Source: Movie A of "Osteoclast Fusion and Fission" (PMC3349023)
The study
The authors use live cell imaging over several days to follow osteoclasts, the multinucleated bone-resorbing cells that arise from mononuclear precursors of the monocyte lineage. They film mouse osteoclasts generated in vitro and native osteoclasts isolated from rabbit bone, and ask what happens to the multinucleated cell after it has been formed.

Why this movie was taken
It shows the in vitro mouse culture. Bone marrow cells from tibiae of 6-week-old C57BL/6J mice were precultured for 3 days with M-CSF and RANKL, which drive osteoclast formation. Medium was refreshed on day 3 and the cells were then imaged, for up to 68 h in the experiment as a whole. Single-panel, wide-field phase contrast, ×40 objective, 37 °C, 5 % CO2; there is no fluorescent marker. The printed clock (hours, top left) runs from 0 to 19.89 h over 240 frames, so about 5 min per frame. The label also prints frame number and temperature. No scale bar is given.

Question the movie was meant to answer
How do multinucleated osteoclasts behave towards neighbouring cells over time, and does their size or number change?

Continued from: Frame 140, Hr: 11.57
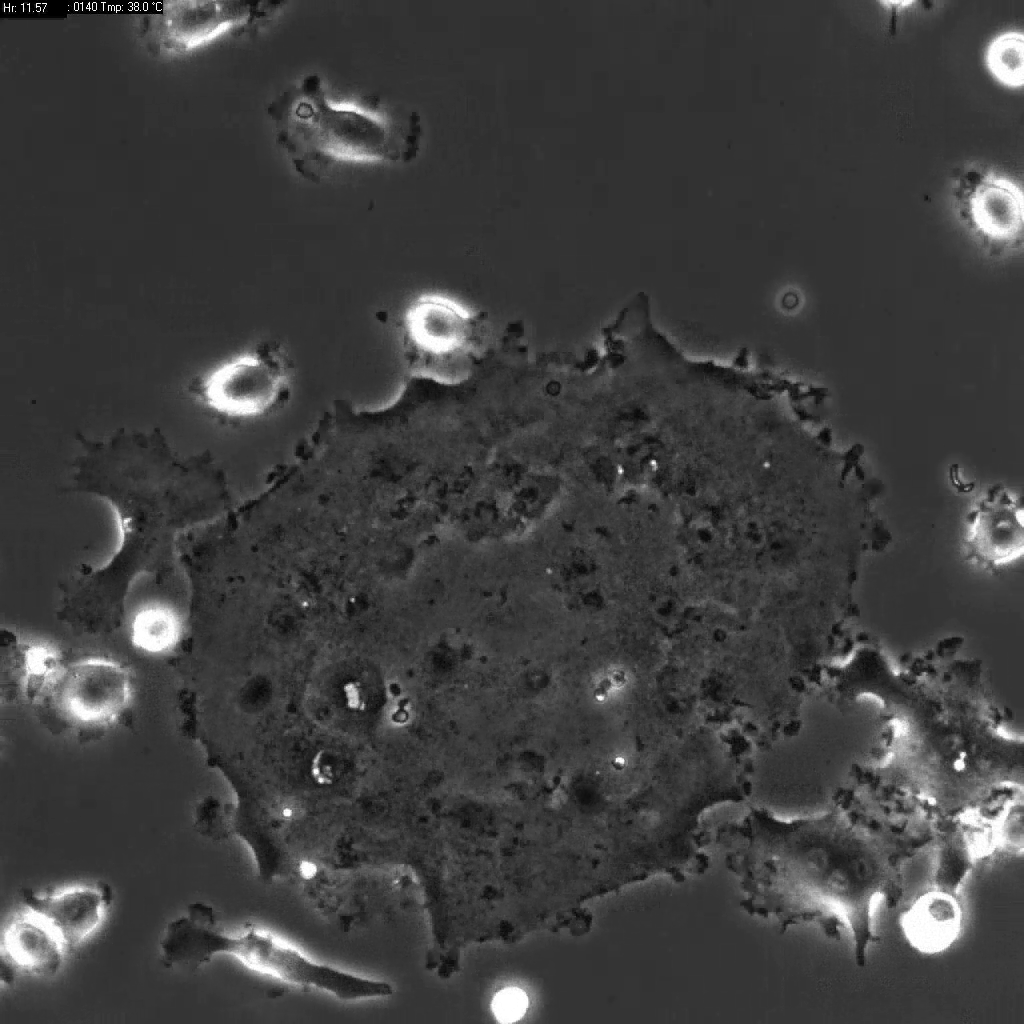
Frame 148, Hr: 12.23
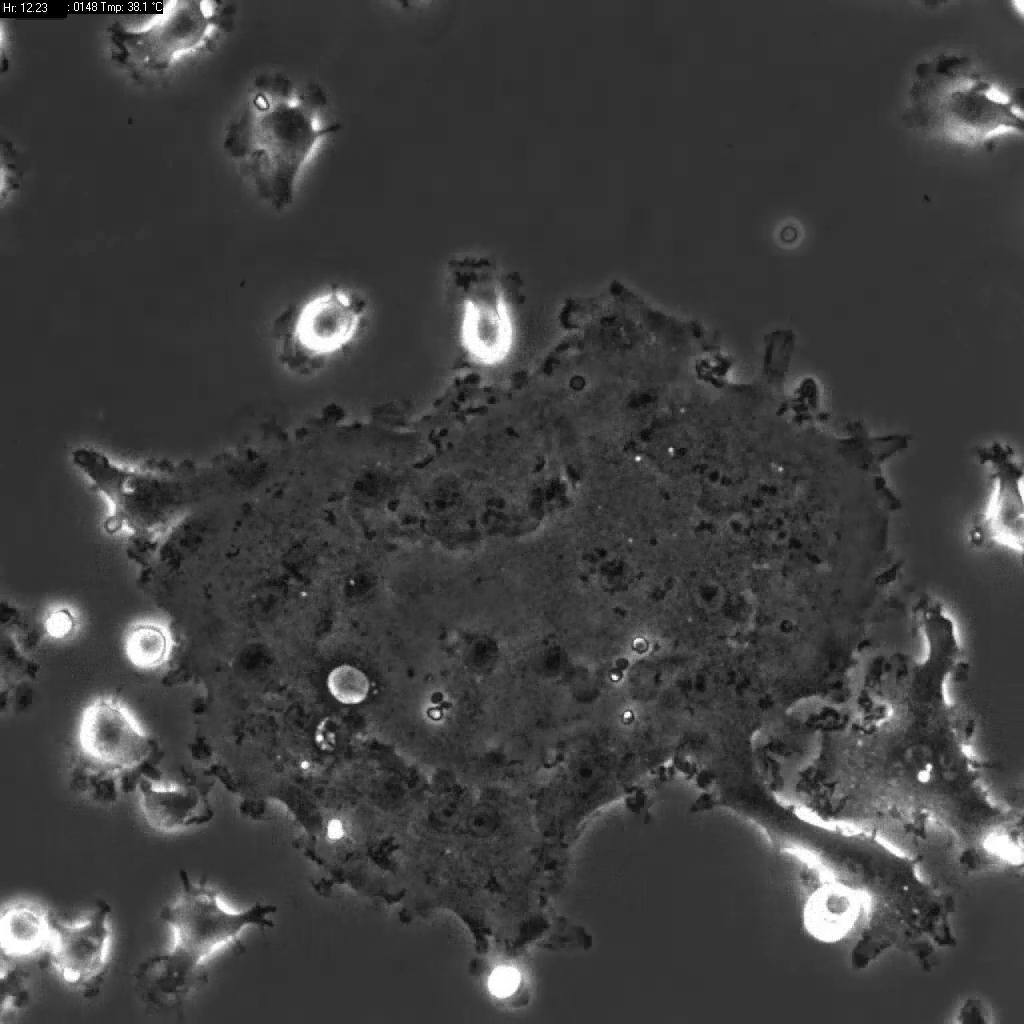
The osteoclast's pause in growth is probably over, with two docked cells opening into it on opposite sides. The lower of the two right-hand neighbours elongates, and from about 11.9 h its near end runs into the osteoclast's corner without a visible boundary. By 12.23 h it is a thick arm with a ruffled far end. As it stretches, the osteoclast's lower edge beside it bows into a deep, smooth arc, so the pair is probably under shared tension. Its partner above still shows a clear edge despite overlapping ruffles.

On the left, the pale, flat cell draws in its lower process and shrinks to a pointed lobe broadly based on the margin. If this is fusion, my suggestion that it was stromal or non-competent was wrong; it may have needed hours of contact. Both could still pull free, as an earlier partner did.

The upper cell now ruffles away from the osteoclast, still unmerged. Inside, the irregular bright inclusion rounds into a smooth sphere, perhaps a phagosome whose contents are swelling or breaking down.

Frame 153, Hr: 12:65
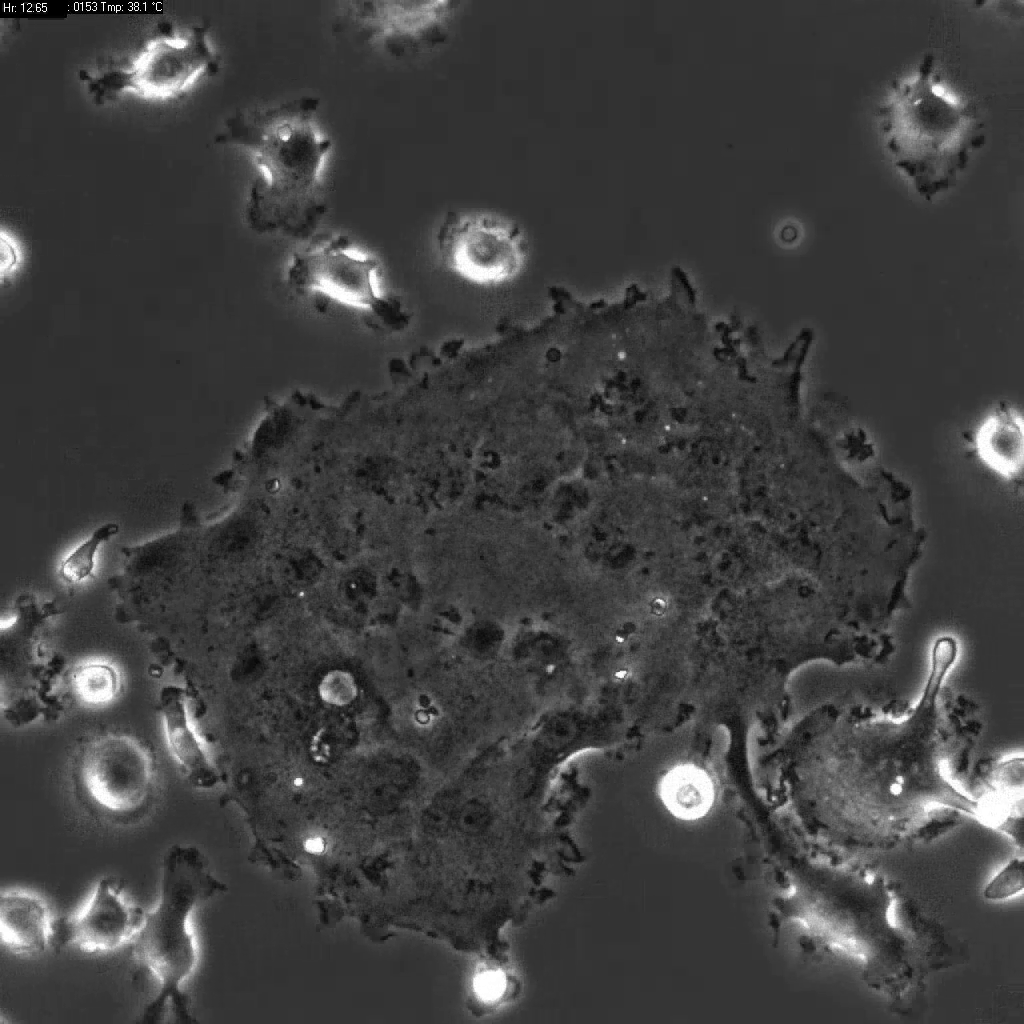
The osteoclast gains one partner while its hold on another weakens. On the left, the pale, flat cell rounds to a small, bright lobe and disappears into the margin by about 12.5 h, leaving dark, nucleus-like spots beneath the new edge; fusion is now the likeliest reading, after hours of contact. The small spindle-shaped body just outside the tip was already a separate small, round cell nearby before the merger, which then spread and approached, so it is not a piece pinched off during it.

On the right, the arm I read as opening into the osteoclast thins to a thread by 12.48 h, then thickens without breaking, while the body beyond it keeps its own ring-like nuclei. Cytoplasm may be shifting through a narrow bridge, or a stretched adhesion is relaxing; fusion is therefore less certain, and pulling free or fission remains possible. Its partner withdraws from the osteoclast, leaving a clear gap, and overlaps the arm instead. A round, bright cell shifts toward the osteoclast's corner, still distinct.

The bright inclusion turns lobed, then granular, so its smooth form was transient.

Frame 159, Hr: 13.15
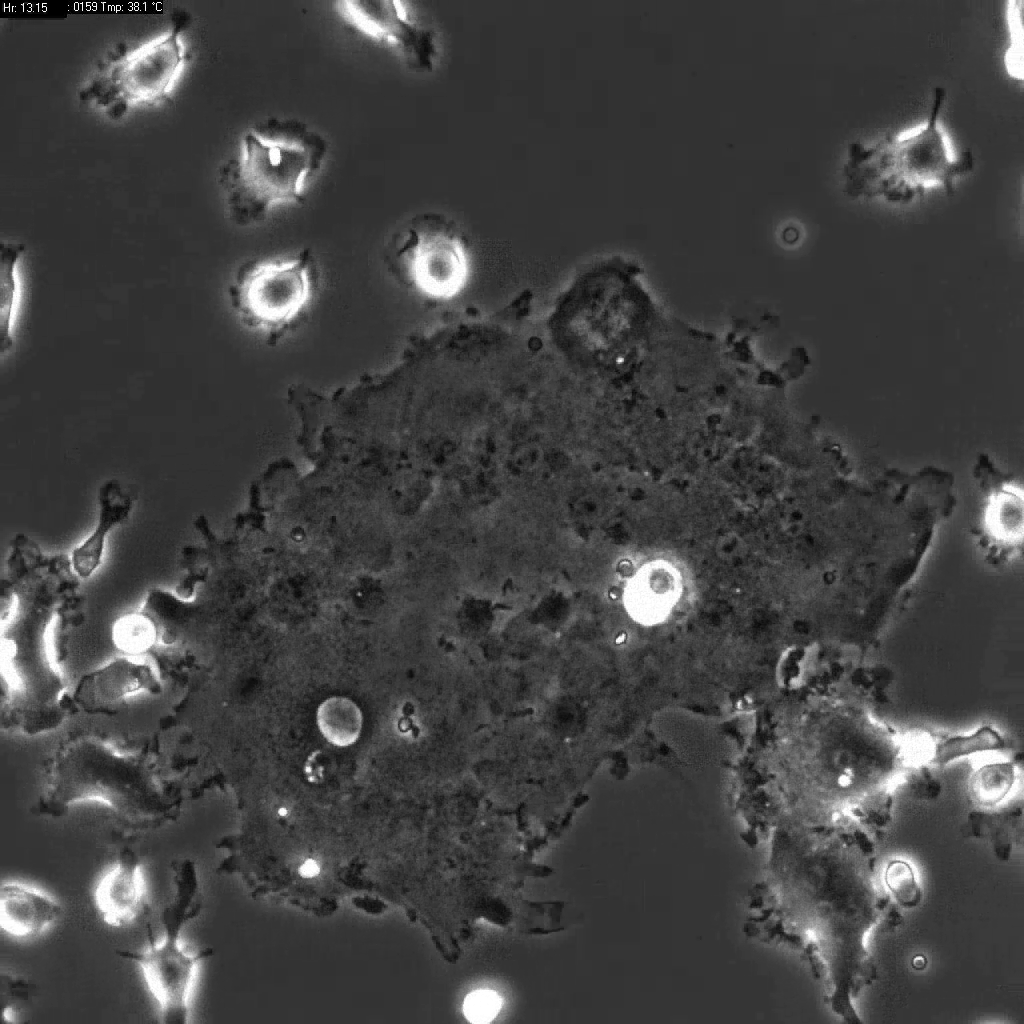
The osteoclast loses its link to the lower right-hand cell. Their arm narrows to a taut thread by about 13.0 h and has gone by 13.15 h, leaving that cell's body outside beside its partner. My earlier claim that this cell was opening into the osteoclast is now doubtful: a stretched adhesion letting go explains it more simply, though a brief cytoplasmic bridge or fission remains possible. The partner, which had withdrawn, now overlaps the osteoclast's ruffles again with its own outline intact.

The round, bright cell reaches the margin around 13.0 h and moves well inside the outline within 10 min, passing the small inclusions there. It stays rounded and refractile, so it is probably riding over the osteoclast's upper surface rather than fusing, although engulfment cannot be excluded.

At the upper margin, a dark-rimmed, granular disc grows from about 12.8 h with no visible cell arriving. It resembles the lower-right discs seen near 5 h, perhaps a circular ruffle or local thickening. The left tip draws back; the small cell there now ruffles independently, still unmerged.

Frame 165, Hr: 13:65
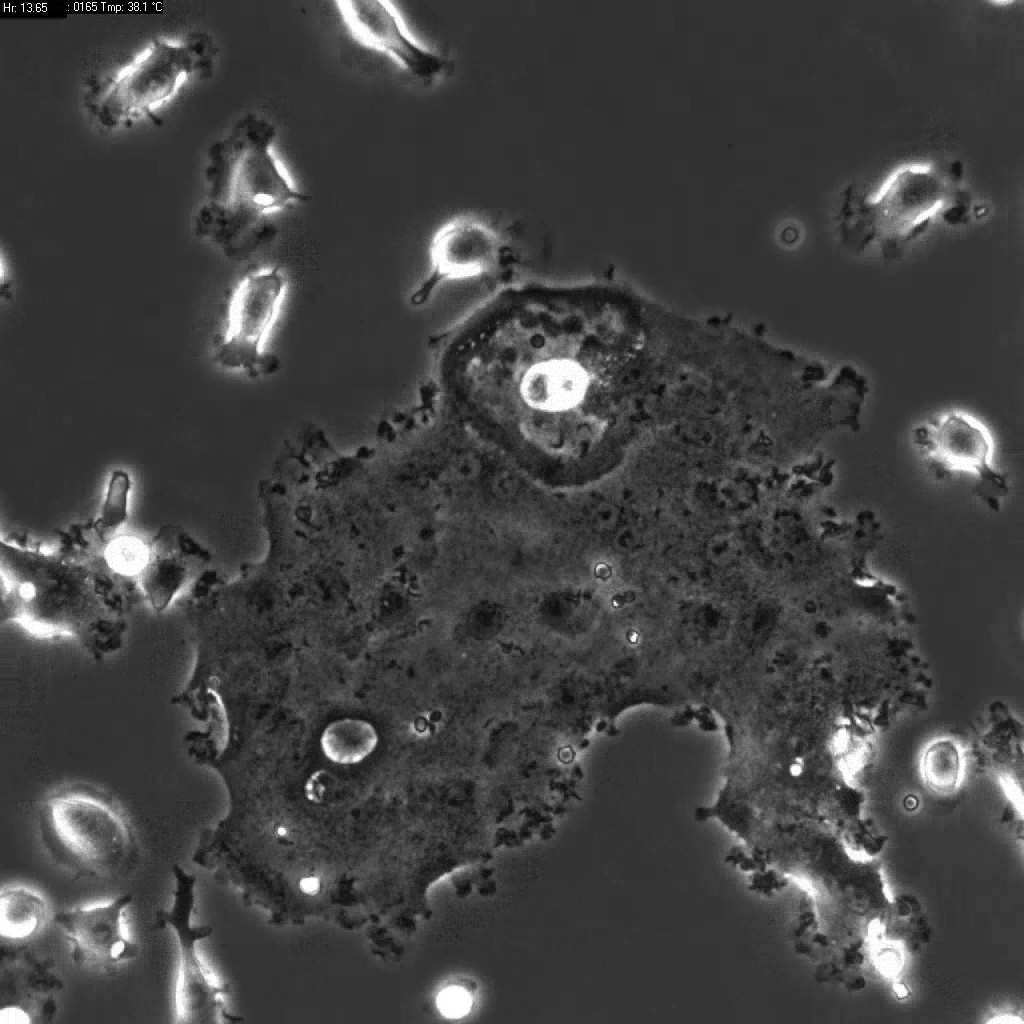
The osteoclast is probably fusing with the right-hand partner that had withdrawn earlier. From about 13.3 h that cell's ruffled outline fades along a widening junction, and by 13.65 h its granular cytoplasm runs into the sheet with no visible boundary. The lower cell of the pair stays joined to its far side as a trailing leg, so it may be drawn in indirectly, although this corner has pulled free before.

The dark-rimmed disc roughly doubles in width, its rim becomes a smooth, thick band, bright folds fill it, and fine phase-bright vesicles appear at its inner side by about 13.5 h. It has lasted some 50 min, long for a circular dorsal ruffle, but in other cells such ruffles pinned at the cell edge far outlive the usual ones (PMC5481797), and the smaller discs near 5 h also left vesicles. In other osteoclasts, podosome rings also extend toward the periphery (PMC1779809). Actin is not labelled, so both readings stand.

The round, bright cell crosses the sheet and then the disc's rim while staying refractile and leaving the small inclusions behind, which supports riding on top over engulfment. The upper cell touches the margin around 13.5 h, then pulls away trailing a tail.

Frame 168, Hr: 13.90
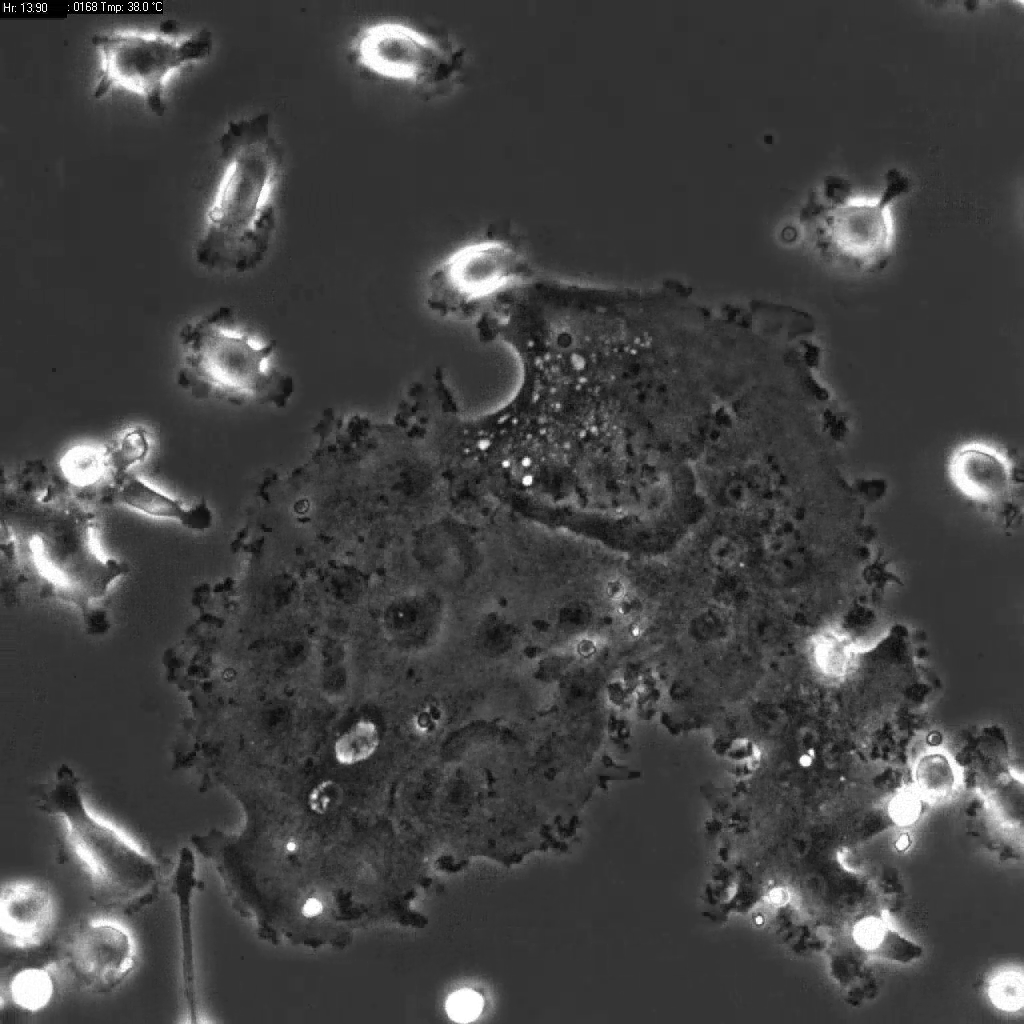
The osteoclast's dark-rimmed disc breaks open within about 15 min. Its outer rim dissolves, and the adjoining margin snaps back into a smooth, concave bay, probably as local adhesions let go under tension. The inner rim persists as an arc that shifts deeper into the sheet, which suits a travelling band of podosomes or actin. The fine phase-bright vesicles multiply where the disc was, as happened when the smaller disc collapsed near 5.3 h. They are probably macropinosomes from a large circular ruffle, though vacuoles exposed by thinning are also possible. Fainter arcs now appear elsewhere in the sheet.

The round, bright cell is off the osteoclast and against the upper cell by 13.73 h, confirming that it was riding on top. By 13.82 h only one body remains there, so it may have floated away or merged with the upper cell. A second round, bright body, earlier lying over the right-hand pair, is over the main sheet by 13.73 h and stays there, another probable rider.

On the right, the partner's junction stays broad and the trailing leg spreads into a ruffled lobe, which strengthens the case for fusion. The deep notch beside it partly fills, and ruffles erase the left-hand concavities, so retraction is local.

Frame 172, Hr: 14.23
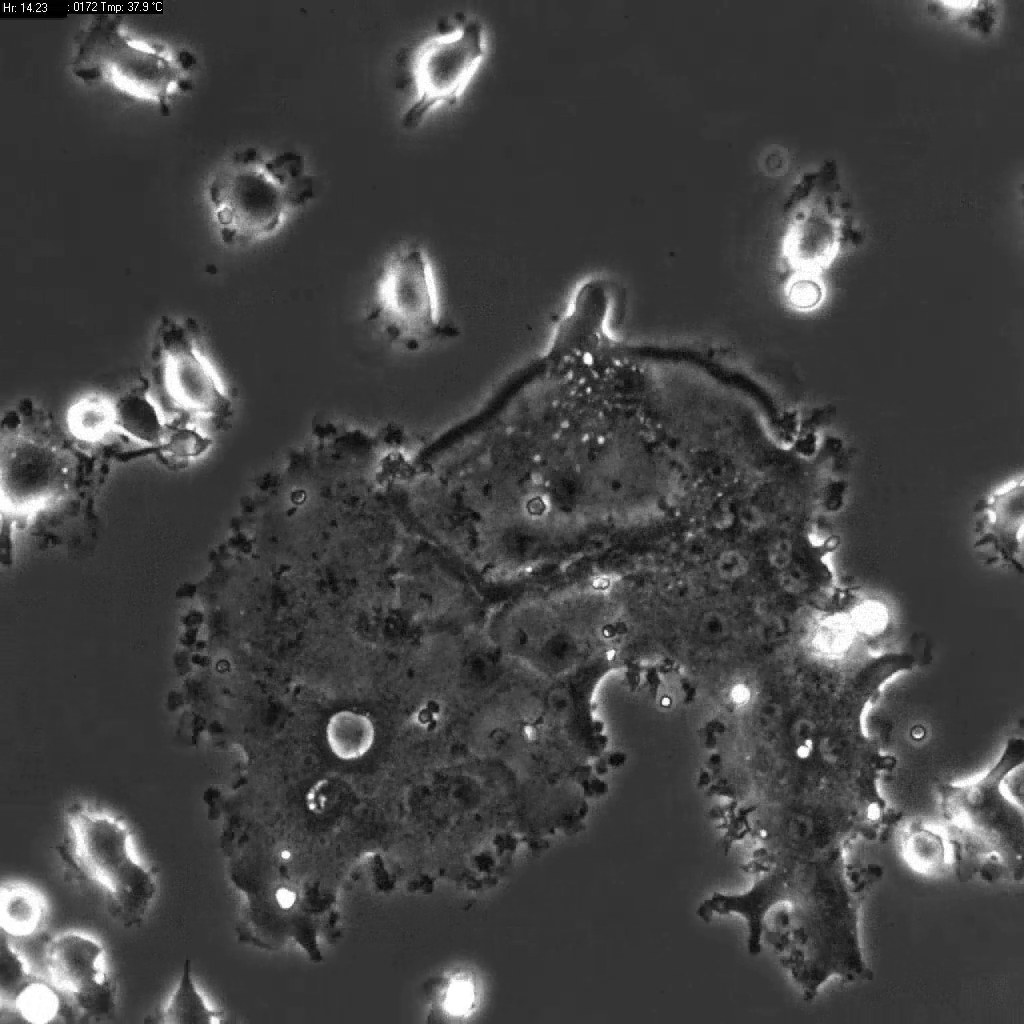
The osteoclast draws in its upper lobe while its inner dark band is reorganised rather than lost. The band moves deeper into the sheet until about 14.1 h, then its right part bends back upward. Similar smooth bands form along the upper margin as the bay fills by 14.15 h and the upper right corner retracts, so by 14.23 h bands nearly encircle this domain. Such a long-lived, shifting belt is probably podosomes and contractile actin; it may have grown out of the ruffle-like disc rather than replaced it, and thickened cytoplasm piling up is possible. The vesicles gather at the base of a narrow stub, probably where the lobe stays anchored.

The upper cell lets go by 13.98 h, rounds up and re-spreads unmerged. On the right, the partner and trailing leg become one long arm with ring-like nuclei, still broadly joined, supporting fusion. The smooth notch beside it deepens again, so this junction may be under tension.

The bright inclusion rounds into a sphere again, suggesting reversible swelling rather than steady breakdown.

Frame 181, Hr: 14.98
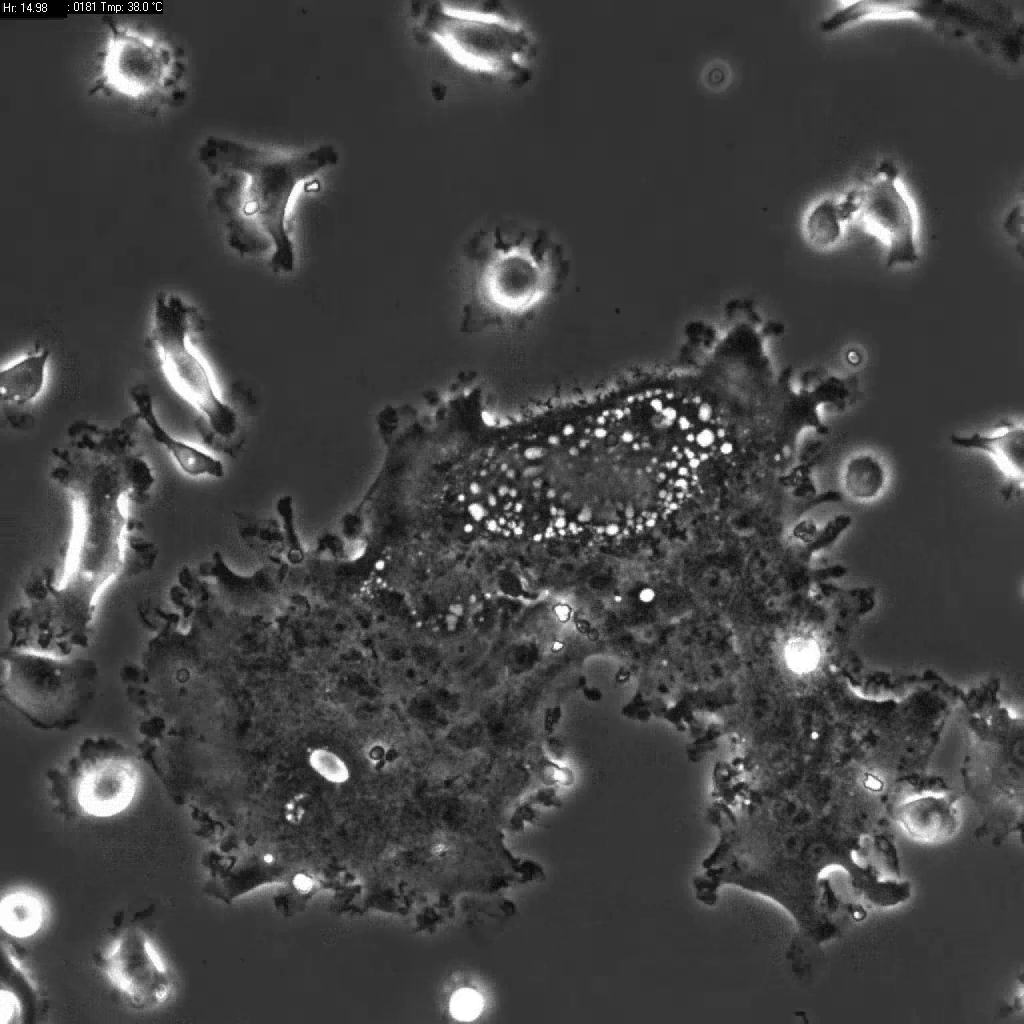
The osteoclast's belt-enclosed upper domain first spreads, then contracts and fills with vacuoles. By 14.48 h the stub is absorbed and the upper band fades into a ruffled edge, so local tension probably relaxes. By 14.65 h that edge has drawn in to a straight margin fringed with fine spikes, probably retraction fibres, while a dark arc persists on the domain's left and then fades. Fine phase-bright vesicles appear on the domain's lower right from about 14.4 h, line its lower edge by 14.56 h, and enlarge into a ring around a clearer centre by 14.98 h. Vesicles have repeatedly followed ring or band reorganisation in this cell, so macropinocytosis linked to ruffling is a good candidate source. Swelling endosomes or lysosomes would look similar without a fluid tracer.

On the right, the arm widens and extends a ruffled bridge to another neighbour; contact is clear, fusion is not. The upper cell touches the margin again and leaves unmerged. The large inclusion shrinks from sphere to small ellipse, so its volume or shape remains unstable.

